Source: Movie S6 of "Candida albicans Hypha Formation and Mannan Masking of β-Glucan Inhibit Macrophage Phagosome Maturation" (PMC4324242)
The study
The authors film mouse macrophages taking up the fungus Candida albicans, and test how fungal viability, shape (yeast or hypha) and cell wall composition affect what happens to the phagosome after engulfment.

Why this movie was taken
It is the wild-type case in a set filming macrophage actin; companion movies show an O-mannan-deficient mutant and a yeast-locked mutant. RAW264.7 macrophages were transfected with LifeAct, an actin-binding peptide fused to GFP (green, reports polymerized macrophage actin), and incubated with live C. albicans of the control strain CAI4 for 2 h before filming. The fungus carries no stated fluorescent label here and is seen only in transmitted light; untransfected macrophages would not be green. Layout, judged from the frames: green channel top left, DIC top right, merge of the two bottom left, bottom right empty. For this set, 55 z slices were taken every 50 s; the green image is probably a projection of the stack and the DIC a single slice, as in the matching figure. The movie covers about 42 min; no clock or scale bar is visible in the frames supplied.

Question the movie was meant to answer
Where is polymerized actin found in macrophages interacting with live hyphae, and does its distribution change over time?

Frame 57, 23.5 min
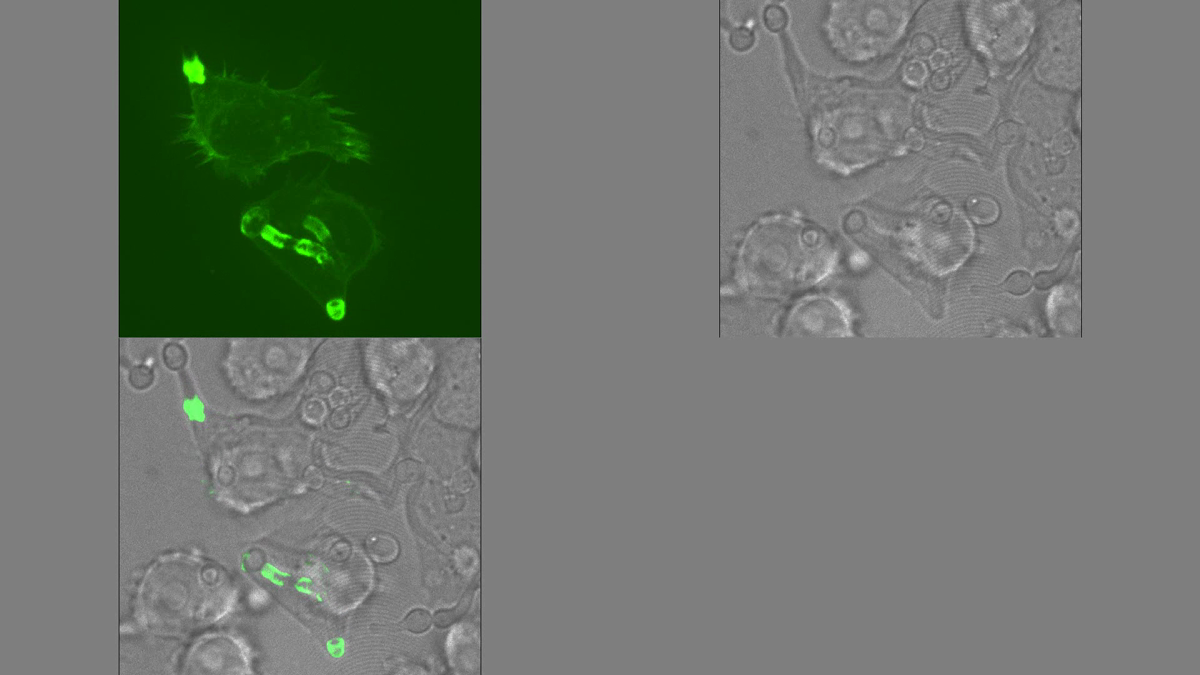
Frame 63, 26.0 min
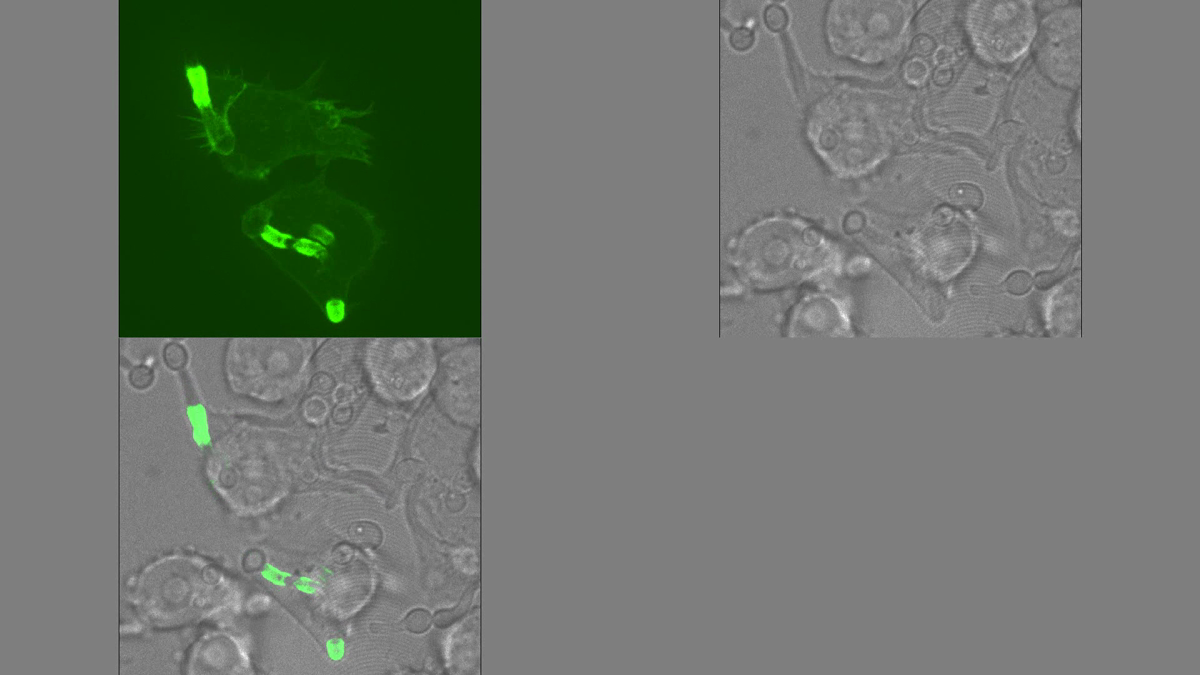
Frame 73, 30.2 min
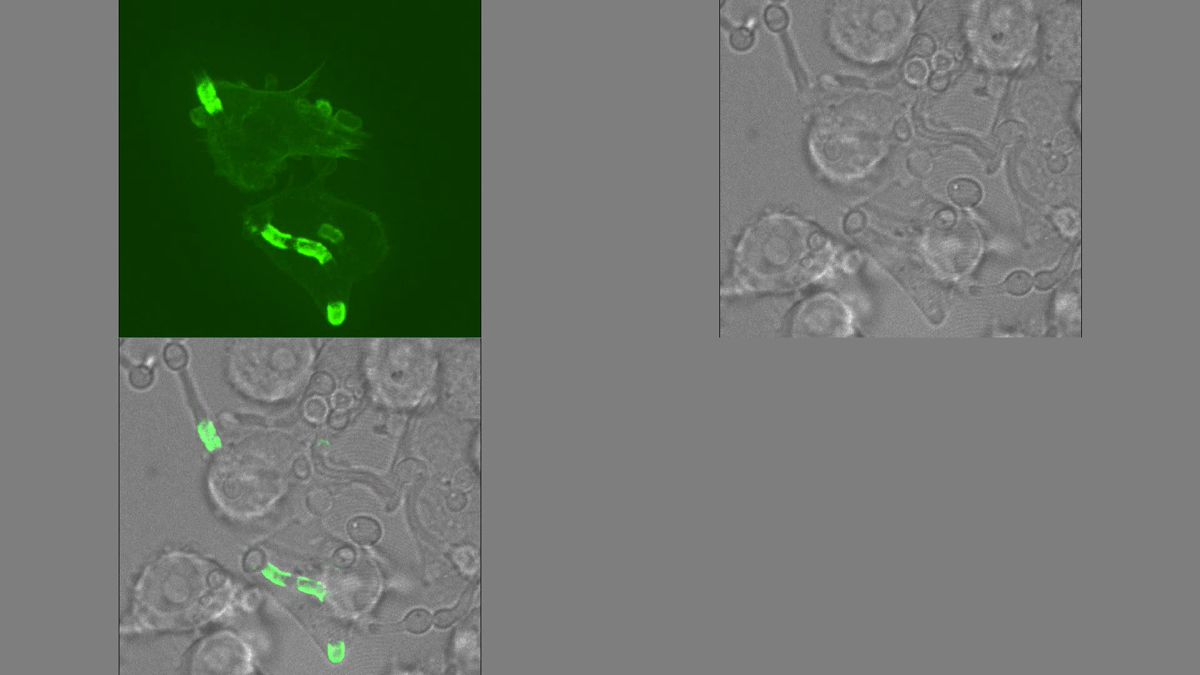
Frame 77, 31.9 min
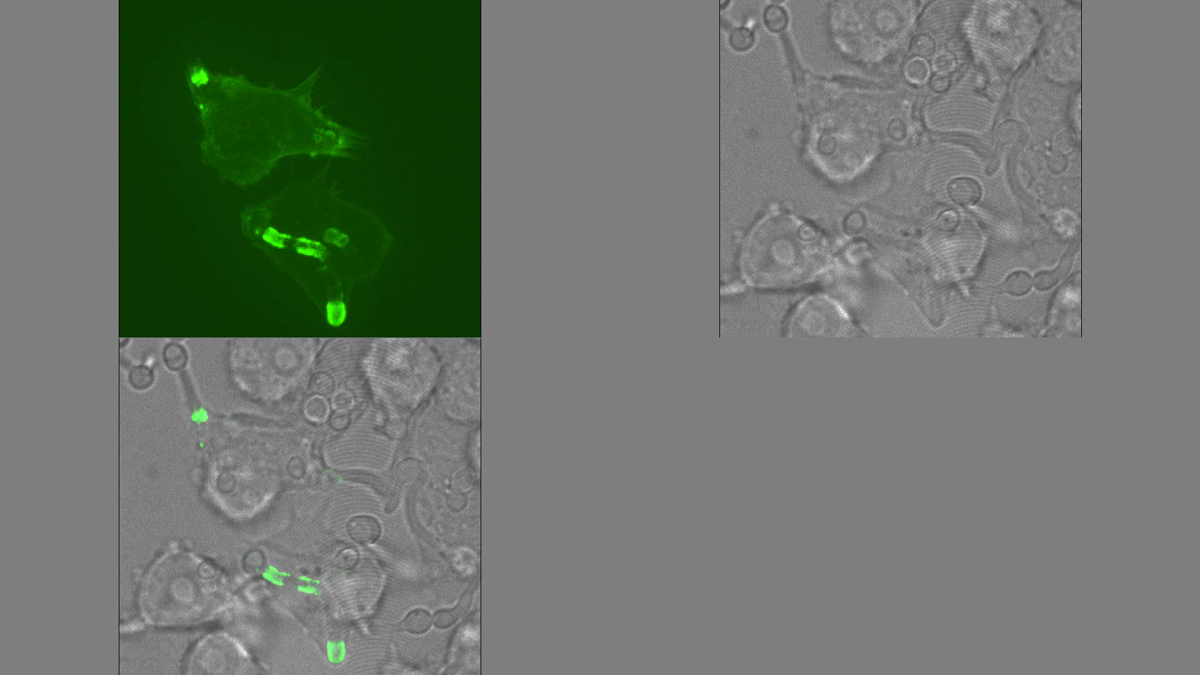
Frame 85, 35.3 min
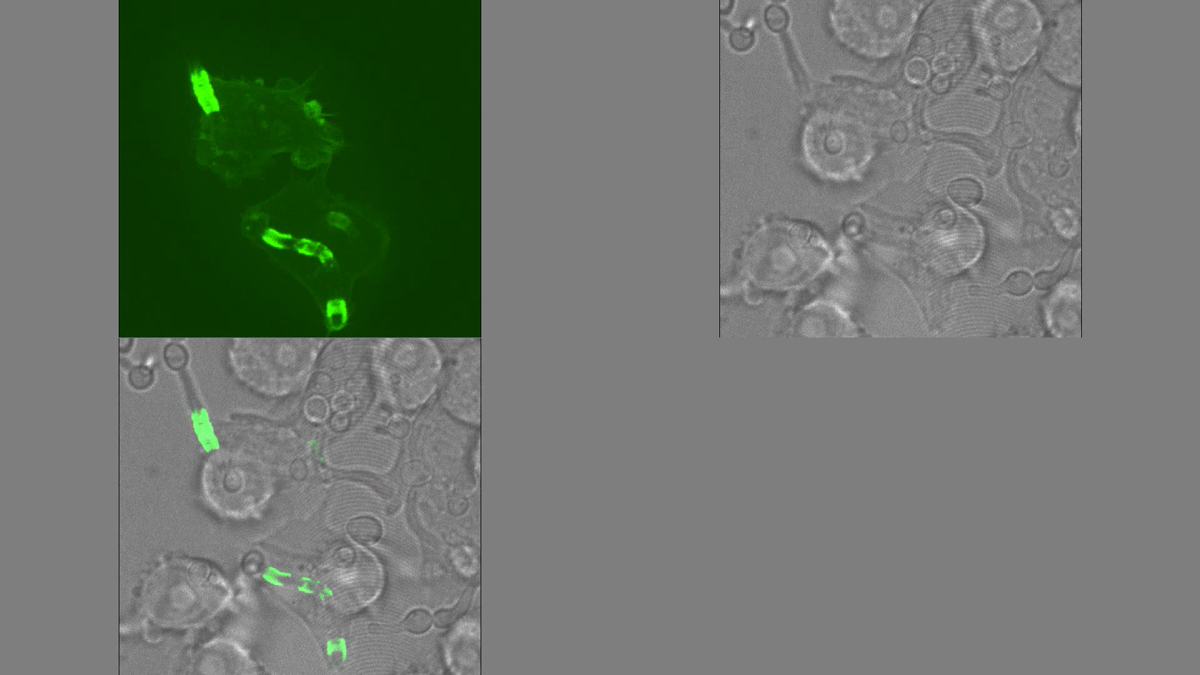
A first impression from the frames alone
The cell edge switches between blebs and spikes in step with collar regrowth and collapse. From 22.7 min the frames show spikes after the 23.5 min collapse, blebbing while the collar is rebuilt or dense (about 26 to 31 min), loss of blebs and return of spikes at 31.9 min, blebs again during regrowth (33.6 to 35.3 min), fewer blebs around the 37 to 38 min collapse, and spikes at 42.0 min. Inference: collar and cortex may compete for a shared pool of actin or nucleators, or one contractility or calcium signal may set both. Against a simple rule, the large collar before 22 min coexisted with a spiky, bleb-free edge, so the coupling would have to appear only after the first collapse.

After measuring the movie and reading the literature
Macrophage edge blebs: link to collar unproven
In one macrophage gripping a fungal filament, the actin collar shrank and regrew several times and the far edge changed between blebs and spikes, but the apparent link between the two rests on a single event out of five.

The upper macrophage grips a hypha with a bright actin collar. The first reader proposed that its far edge switches between blebs and spikes in step with the collar. The parts are visible; the link is not established.

The decisive test goes against it. At five abrupt collar falls, blebs on average dropped and spikes rose (p 0.010 and 0.007). Remove the fall at 32 min and neither remains significant (p 0.29 and 0.14; late period only, 0.60 and 0.62). Over the whole film neither score follows collar area at zero lag (p 0.46 and 0.39), and lag-corrected tests in the late half give 0.09 and 0.30. Scores moved the expected way at 4 of 5 falls, so a weak effect is possible.

What is seen: the collar shrinks and regrows, with abrupt falls at 16, 22.7, 32, 37 and 42 min and no clean period. Blebs become commoner after about 22 min, present in 10 of 27 early and 18 of 24 late stacks, while the cell rounds in DIC. Three details were misread: the early edge was not bleb-free, blebs peaked at 30-31 min as the collar was shrinking, and they remained at 42 min. My scoring was shuffled with the collar hidden, but I had seen the ordered frames.

What is untested: why the cell blebs. I infer progressive contraction or stress, but no myosin, calcium, lower-light or fungus-free control exists, and neighbours' blebs were not counted.

A side result concerns brightness. LifeAct in this cell's interior opposes collar area (rho -0.57, p 0.0003) and the neighbour's does not follow. It holds across thresholds, yet has limits: the early half depends on detrending, the far end alone is weaker, lag-corrected tests give 0.08 and 0.35, and the rise at the five falls loses significance without the last (p 0.12). It appears in 1 of 4 cells, and does not predict blebs or spikes. Probe, actin or thickness could cause it.

The paper shows this cell at 1, 7 and 15 min as its entry-cuff example; Figures 5 and 6 give no edge dynamics. The nearest known work reports such cuffs stable for 90 min; what is left is one cell whose collar repeatedly collapses in part. Pool competition is known elsewhere, and this probe can disturb actin.

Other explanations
1. Shared actin or nucleator pool drives the edge (about 7%). For: interior LifeAct opposes the collar in this cell; network competition is established elsewhere. Against: interior LifeAct predicts neither blebs (rho 0.10) nor spikes (-0.10); 1 of 4 cells; the probe alone could redistribute.

2. One pulsed contractility or calcium signal (about 10%). For: the 30-32 min sequence, large blebs and a protrusion beside the collar, then collapse, bleb loss and spikes. Against: a single event; not testable without a reporter.

3. Artefact creates the edge changes (about 3%). For: projected, compressed images. Against: blebs visible in DIC.

For the side result only: thickening on rounding (removing projected cell area leaves rho -0.62, a check, but true volume is unknown), probe redistribution, or actin redistribution. Glare from the collar would give the opposite sign; background is flat.

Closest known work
Nearest, PMC5897098 (opened in passages): formin-dependent F-actin cuffs on C. albicans hyphae, stable for at least 90 min without contracting, with actin turnover. Same structure. Differs: this collar repeatedly loses much of its area and regrows. That contrast, in 1 cell, is all that is left as new.
PMC8053999 (passages): dynamic actin rings and myosin II-dependent hyphal folding; no edge coupling in passages returned.
PMC3694848 (passages): BTK, Vav1, PI(3,4,5)P3 and F-actin at hyphal cuffs.
PMC6586355 (passages): actin networks compete for a limited pool in vitro and in yeast; same principle as the proposed mechanism, other system.
PMC6397297 (passages): Lifeact-TagGFP2, the probe used here, alters F-actin; a caution.
PMC3782453 (passages): blebs and filopodia in parasite-transformed macrophages; no collar.
PMC5425256, PMC7339229 (search abstracts only): Rho/ROCK contraction with blebbing.

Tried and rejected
First leave-one-out ("no32") removed nothing because of an indexing error; corrected in a check, where the effect disappears. Automated bleb area failed to separate frames with plain blebs (frame 68: 352; frame 10: 503). Collar periodicity: not found. A 17-stack sub-window gave strong lag correlations (up to about 0.8; blebs p 0.00 on 16 shifts, spikes 0.125) but was chosen after seeing the data. The interior result was tried in three other cells and was not significant in the expected direction. Other windows around falls: one step p 0.20 blebs, 0.028 spikes; three steps p 0.068 and 0.036, all non-significant without the 32 min fall.

